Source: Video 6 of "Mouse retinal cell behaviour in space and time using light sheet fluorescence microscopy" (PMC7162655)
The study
The authors set up light-sheet fluorescence microscopy of mouse eye tissue, fixed and live, to image vessels and neurons in 3D and over time without flat-mounting the retina, in normal development and in disease models.

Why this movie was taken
It is part of the live imaging of normally developing retinal vessels, here in the capillary plexus, further back from the sprouting front. The retina is from an mT/mG x Cdh5(PAC)-CreERT2 pup; tamoxifen at postnatal days 1 to 3 switches on GFP in endothelial cells (green). Retinas were dissected at about P4 to P5, cut into quarters, embedded in low-melting agarose and kept in medium at 37 °C. Single panel; each frame is a maximum intensity projection, drift-corrected and background-subtracted. The caption gives one image per 20 min for 9 h; the printed clock, apparently h:min:s, runs from 00:00:00 to 09:40:00. Scale bar 20 µm.

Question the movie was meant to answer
How do endothelial cells and vessel branches in the capillary plexus behave over several hours in the explanted retina?

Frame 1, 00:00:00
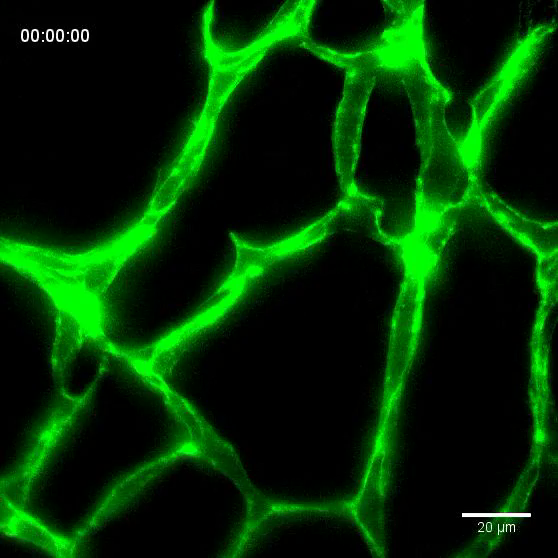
Endothelial cells here form the capillary plexus of a P4–P5 mouse retina, the young mesh behind the sprouting front. Cre has switched recombined endothelial cells from membrane tdTomato to membrane GFP, so the signal outlines their surfaces and any protrusions. Pericytes, astrocytes and macrophages are probably present but lack this label. In the living retina, VEGF from hypoxic tissue drives sprouting, and blood flow then helps select branches: endothelial cells migrate out of poorly perfused segments, which thin and regress, while others are stabilised. The explant has lost its circulation, so the movie tests what endothelial cells do over hours without normal flow.

At the start the network is largely continuous, its branches joined into closed meshes. Many segments, roughly 5–10 µm wide, show two bright membrane edges around a dimmer centre, consistent with tubes that have a lumen, though a projection cannot prove it is open. Calibre is uneven: a slender bridge links two lower junctions and could be a new connection or a regressing one. Very bright nodes probably contain overlapping or thicker cells. Below one, endothelium encircles a gap of only about 10 µm, and a short pointed process projects from a mid-plexus branch, both plausible sites of remodelling. A single frame cannot show whether either is growing or retracting.

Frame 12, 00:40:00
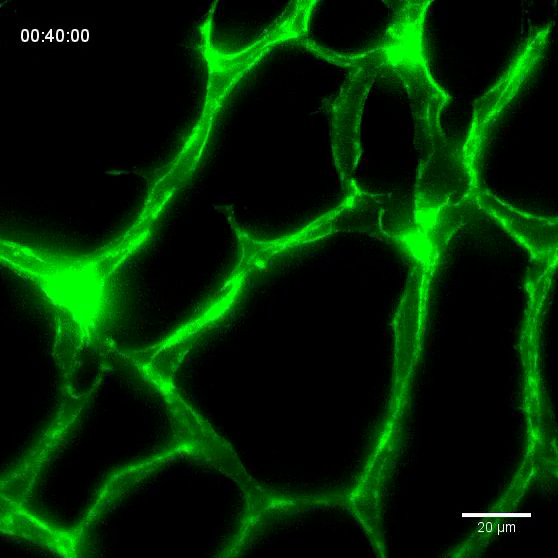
The endothelial cells are still motile despite the lost circulation, and they are sending out new protrusions from branches that already looked tubular. The pointed process on the mid-plexus branch proves to be growing: it lengthens by roughly 8–9 µm and ends in a small forked tip. A second, hair-thin process reaches about 10 µm into the avascular space from the upper-left vessel. Such extension, about 0.2 µm/min, fits actin-driven filopodia, probably probing VEGF and matrix as sprouting cells do at the front. Near the upper-right junction, a fine thread seems to span two neighbouring vessels at 20 min but is not evident by 40 min, so the contact was probably not stabilised.

The large left node becomes broader and rounder, while its link to the junction below thins to a faint strand. A cell may be rounding for division, or cells may be retracting into the node; saturation hides which. The mesh otherwise holds, and the slender lower bridge persists, though dimmer.

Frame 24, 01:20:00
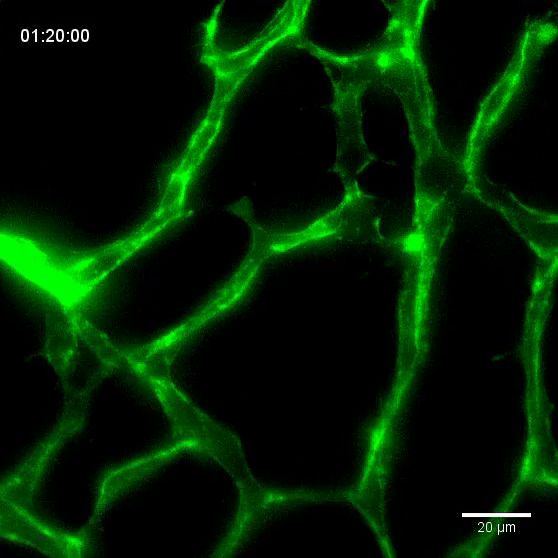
The endothelial cells are rearranging within the mesh rather than pulling it apart. The swollen left node holds until about 01:00; then, within 20 min, its brightest mass stretches along the branch that leaves the node away from the mesh, suggesting a cell moving or re-spreading along the vessel. No daughter pair is visible, so division remains unproven. Its link to the junction below has widened into a dim, two-edged segment, so the earlier thinning was temporary, not the start of a lost connection.

The mid-plexus sprout changes mode: its forked tip broadens into a thin fan, like a lamellipodium. The facing vessel has lost its earlier outer filopodium but now bears a short inner spike, pointing across a gap of roughly 9 µm. These could be partners for a future anastomosis, though they do not touch. The bright right-hand nodes look smaller, but the whole network has lost about a third of its signal since the start, so most of this is probably bleaching rather than cells leaving. Between them, the short dim segment develops ragged, spiky edges, which could mean probing or retraction.

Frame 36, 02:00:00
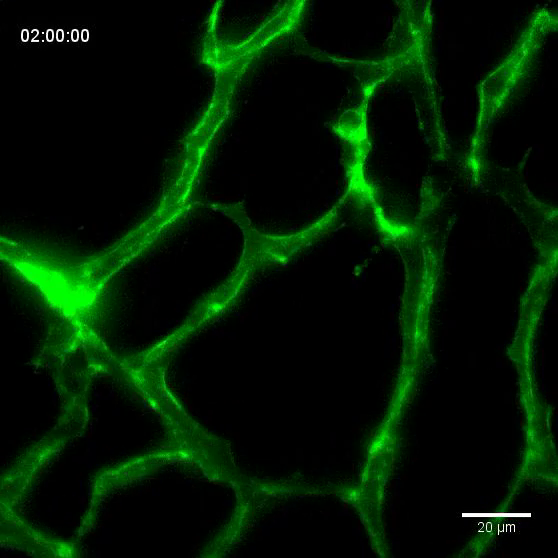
The endothelial cells now build and dismantle connections side by side. The mid-plexus sprout and the spike on the facing vessel approach each other from both sides, narrowing their gap to about 3 µm by 01:40; by 02:00 a thin process appears to bridge it. This supports the anastomosis suggested earlier, although overlap in the projection could mimic contact, and nothing yet shows a lumen.

The dim segment near the upper-right junction stays broad and two-edged until 01:40, then within 20 min condenses into a narrow, intensely bright, knobbly strand. A ring about 6–7 µm across bulges from it, and small fragments lie nearby. The bright nodes at its two ends shrink sharply in the same 20 min, so some of their membrane may have moved into it. Contraction would concentrate membrane GFP this way; with blebs and debris, it suggests a stressed or dying cell, although an endothelial cell migrating in could also explain the brightness. The strand remains continuous, so regression is not yet proven. Beside it, the dim junction between the right-hand vessels fades to a near-gap, probably as its cells withdraw.

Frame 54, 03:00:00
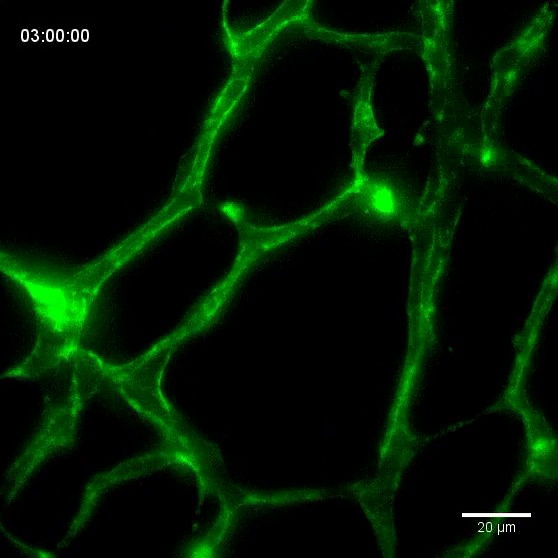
The endothelial cells fail to consolidate one new connection and are losing an older one. The mid-plexus bridge persists and thickens through 02:40, so contact was probably real, but by 03:00 it has parted from the facing vessel, leaving a gap of about 5 µm and a blunt, bright tip. Tension or unstable junctions could cause this recoil; without flow, little may stabilise a new contact.

In the condensed segment, the ring disappears and the upper part re-spreads by 02:20, which argues against death of the whole segment. Membrane then gathers in the lower part, and between 02:40 and 03:00 it rounds into a compact sphere, leaving scarcely any link to the right-hand vessel. The cell could be retracting, dying or entering mitosis; daughters or fragments would decide.

The near-gap between the right-hand vessels refills with a dim, broad sheet, so the withdrawal I suggested was temporary. Lower down, a hair-thin thread newly spans about 25 µm between two vessels, probably a filopodial contact.

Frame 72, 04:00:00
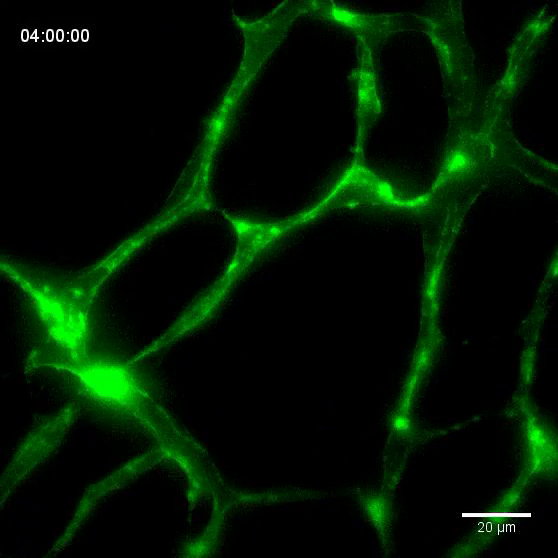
The endothelial cells repair a connection that seemed to be failing. By 03:20 the compact sphere near the upper-right junction has re-spread into two knob-tipped processes. The lower one reaches the right-hand vessel by 03:40, and by 04:00 a continuous, curved strand joins them, while the upper one has shortened to a bead. So the loss I described was temporary; recovery argues against death of this cell, and no clear daughter pair supports mitosis.

At the lower-left junction, a cell apparently rounds up within 20 min: the broad, two-edged endothelium of 03:20 gives way by 03:40 to an intensely bright oval about 15 µm long. The adjoining mid-plexus branch tapers to a point. The lower-left branch, whose small loop below the left node has already opened at 03:20, parts from the junction, as if spread membrane had been withdrawn. Mitotic rounding is plausible, but contraction or a cell arriving from the shrinking left node could look similar. A second cell, low on the far-right vessel, also rounds to about 10 µm by 03:40 and elongates again by 04:00, without clear daughters.

The mid-plexus sprout sends a fine thread back toward its former partner, so it is still probing. The upper-left vessel loses its clear double edge, possibly through lumen narrowing without flow.

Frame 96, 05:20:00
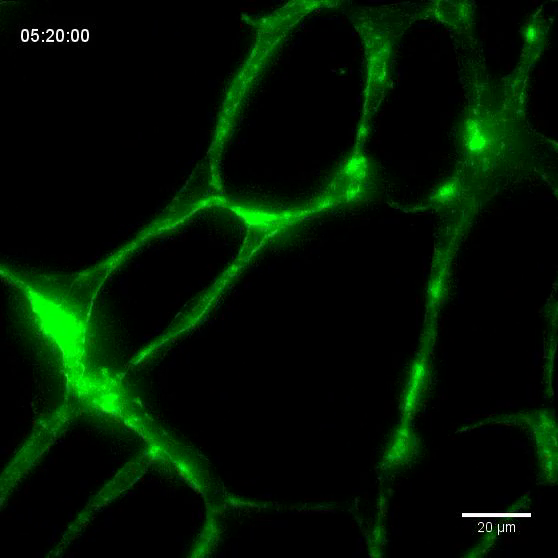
The endothelial cells swap one connection for another. The mid-plexus sprout regains its former partner: its fine thread touches the upper-left vessel by about 04:20, membrane briefly brightens on the facing side at 04:40, and by 05:20 a thick, continuous strand joins them. This revives the anastomosis that failed at 03:00, though no lumen is evident.

The repaired curved strand, by contrast, thins to beads by 04:20 and has parted by 05:20, leaving a gap of about 5 µm and a fine thread from the right-hand vessel. The cell at the upper-right junction pulls into a crescent, re-spreads raggedly, then bunches up, so retraction or tension probably broke the link.

At lower left, the bright oval re-spreads by 04:20, rounds up again to about 10 µm at 04:40 and spreads once more by 05:00, without a visible daughter pair, while the neighbouring node brightens. Repeated rounding favours contraction or migration over mitosis. The lower-left branch rejoins, but the mid-plexus branch is nearly detached. The long thread from the far-right vessel has lost its contact, leaving a tapered process, and the branch below that vessel also breaks away between 04:40 and 05:20.

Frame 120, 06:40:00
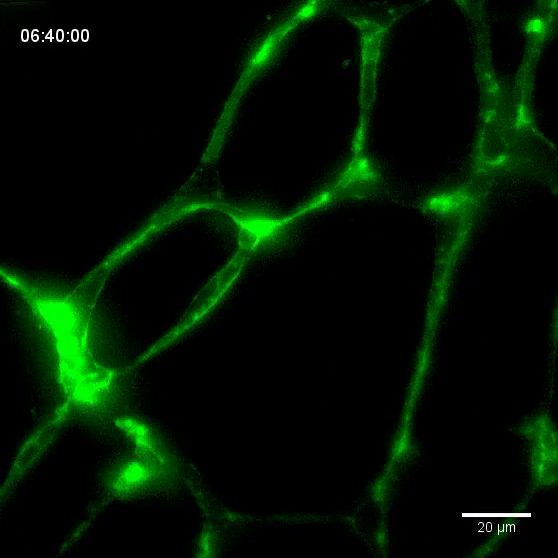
The endothelial cells break the main branch that runs from the lower-left junction toward the slender bridge, probably because contraction overcomes a weak cell–cell contact. Bright membrane stretches along the branch until 06:00, when a narrow constriction separates it into two bodies. By 06:20 they have parted by about 5 µm, and by 06:40 by about 8 µm; the lower one collapses toward the neighbouring side branch, a narrow neck joining it to a small piece left on the main branch, and only faint membrane leads to the next junction. Division could also yield two bodies, but I see no clear mitotic rounding here, so retraction and recoil fit better.

Other links survive. The mid-plexus branch, nearly detached before, regains its junction by 05:40 through a small membrane loop and later widens, with two edges suggesting a lumen. The anastomosis persists, yet the vessel above pulls its bright end back, leaving dim membrane across the gap, so its continuity is uncertain. At upper right, the thread shortens into a blunt cell and the broken link is not restored, while the far-right process retracts to a stub and the branch below it rejoins by 05:40. The slender lower bridge still holds.

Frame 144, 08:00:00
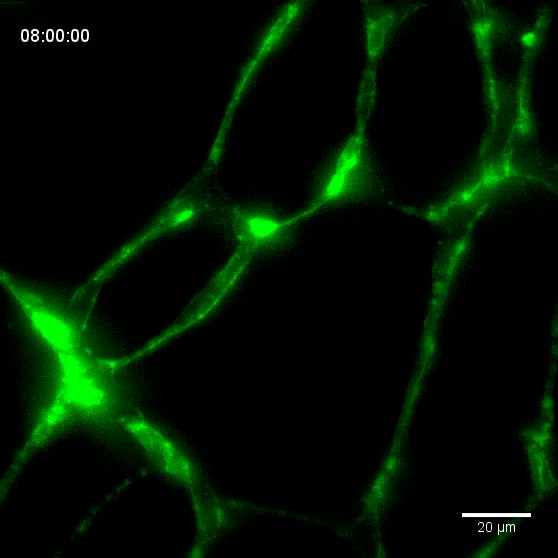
The endothelial cells repair part of one branch while drawing membrane out of weaker links. At lower left, the collapsed body and the small piece above it draw together by 07:00 and form one compact mass by 07:20, then stretch along the main branch to reach the lower junction by 08:00. The side branch is left as a faint, beaded trail, consistent with a cell withdrawing from one branch into its neighbour, as in retinal vessel regression (PMC4401640). The lower body's collapse toward that branch was therefore temporary, though a dim gap of about 5 µm still separates the repaired part from the large left node.

The anastomosis weakens: its bright membrane arch holds until 07:40, then withdraws to a blunt, bright tip by 08:00. A dim membrane sheet still spans the roughly 13 µm to the mid-plexus node, so contact may not be wholly lost. At upper right, the blunt cell spreads into the right-hand junction and trails a beaded thread toward its lost partner. The slender lower bridge dims but remains a continuous thin line.

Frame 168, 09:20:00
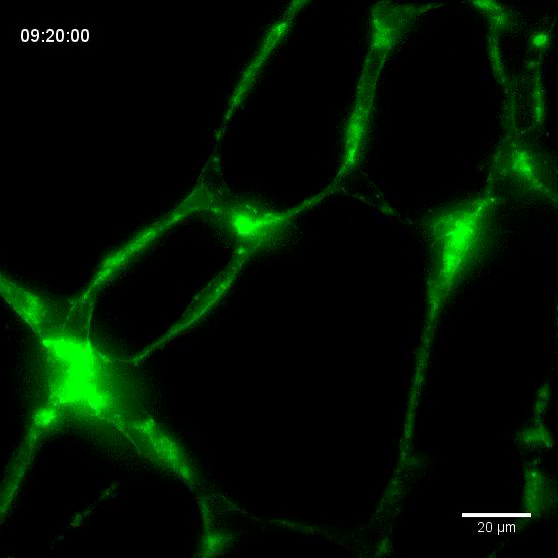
The endothelial cells restore the bright arch of the anastomosis and renew the upper-right contact. By 08:20 the blunt tip has re-spread into an arch joining the mid-plexus node, and the arch lasts to 09:20. The vessel above meanwhile thins to a faint thread, so one link strengthens as its neighbour weakens.

At upper right, membrane bunches into a compact mass by 08:20, then re-spreads. The bunched cell on the facing vessel also spreads, widening its branch and sending out a beaded thread; by 08:40–09:00 a fine strand spans the gap. Within the next 20 min, membrane gathers into a bright wedge on the descending vessel and the link to the vessels above narrows, yet the strand still reaches the membrane beside the wedge. Cell contraction probably forms the wedge, though migration into it is also possible.

The left node condenses as fine membrane edges bridge its gap to the repaired branch. The side branch shrinks to fragments, while the slender lower bridge almost parts at 09:00 but is a faint continuous line at 09:20. The bright body low on the far-right vessel is pinched nearly in two from 09:00, with only dim strands across.

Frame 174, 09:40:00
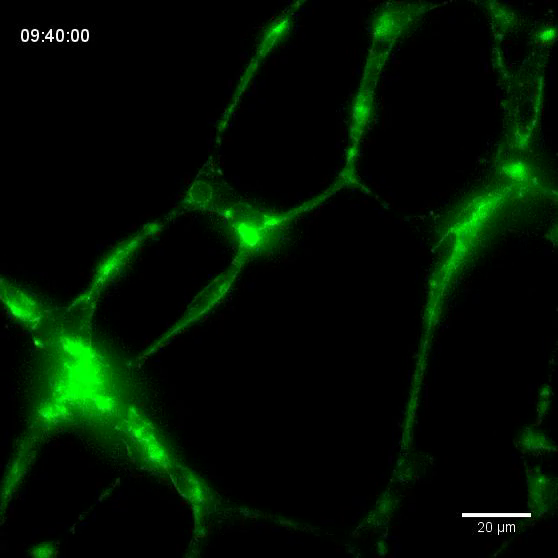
The endothelial cells re-spread on one side of the mesh while loosening it on the other. At right, the wedge stretches within 20 min into a ragged band reaching the upper-right junction, restoring the narrowed link, so its bunching was brief. The facing cell's triangular sheet collapses into a slim fork, whose fine thread meets only faint, ragged membrane beside the band, so that contact is now weak at best. The repaired lower-left branch extends membrane to the lower junction around a small two-edged loop.

Around the left node, several links give way. The mid-plexus branch loses its fine tether, and the branch leaving the mesh on the far side retracts into a blunt mass, leaving about 6 µm of dim membrane. The branch toward the anastomosis also pulls back, leaving faint membrane to its junction. A ring about 7 µm across appears there, possibly a vacuole or bleb; a lumen seen end-on is less likely. The anastomosis holds.

Over the movie, contacts repeatedly form, part and re-form, yet much of the mesh survives and I see no clear division. Absent flow probably limits stabilisation, but explant stress could contribute, and no perfused control is shown.

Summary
Endothelial cells of the capillary plexus line its vessels and can still crawl, extend processes and contract, so branches change as cells exchange contacts. At 00:00 they form a mostly continuous mesh with two-edged, tube-like segments. By 00:40 a mid-plexus branch sends out a sprout, which appears to reach the facing vessel at 02:00, parts by 03:00 and rejoins between 04:20 and 05:20; its bright strand withdraws by 08:00, leaving a dim sheet, and is back from 08:20 to the end. Near the upper-right junction, cells bunch and re-spread; their link is repaired at 04:00, lost by 05:20, re-formed as a fine strand at 08:40–09:20 and barely traceable at 09:40. At lower left, the main branch breaks at about 06:20 and is partly repaired by 08:00, while its side branch dwindles to fragments. By 09:40 many segments are thin strands between bright nodes, the left node has lost much of its link to the branch leading out of the mesh, and the far-right vessel is nearly in pieces. Lost flow probably favours this outcome, with explant stress a possible contributor.

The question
The movie answers the question partly. It shows clearly that endothelial cells remain motile for over nine hours and that branches join, part and rejoin: the mid-plexus sprout at 02:00, 03:00 and 05:20 is the best evidence. The lower-left side branch, continuous at 04:00, beaded at 08:00 and fragmentary at 09:40, shows probable regression by cell withdrawal; in fixed mouse retinas, about 95% of regression profiles show no endothelial apoptosis (PMC4401640). I saw no clear division. Single cells cannot be separated where membrane signals overlap, projection can mimic contact, and open lumens are unproven. Without a perfused comparison, the movie cannot say how much of this instability is normal remodelling.

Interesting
1. The sprout repeatedly meets the same vessel. Its contacts may lack mature junctions, or a residual thread or matrix track may guide it back; the same study describes faster "kiss and run" contacts between tip cells at the vascular front. I am fairly sure of the repetition, unsure of the cause. Live VE-cadherin imaging with unprojected 3D stacks and collagen IV staining would test both.

2. Cells bunch into compact masses and re-spread within 20–40 min without visible daughters (03:00–03:20, 09:20–09:40), and at lower left membrane rounds up twice (03:40 and 04:40). This suggests pulses of actomyosin contraction. I am confident of the shape change, moderately of contraction; mitosis or migration could explain some cases. Faster imaging with nuclear and myosin reporters, plus ROCK inhibition, would help.

3. Two-edged segments give way to narrow strands while membrane gathers at nodes (compare 00:00 with 09:40); the upper-left vessel narrows from roughly 6 to 2 µm. Lumens may collapse without flow as cells withdraw into junctions. Confidence is moderate, because overall signal falls by about two thirds and bleaching or defocus may exaggerate thinning. Luminal staining (podocalyxin or ICAM2), pericyte labelling and a perfused or in vivo control would test this.

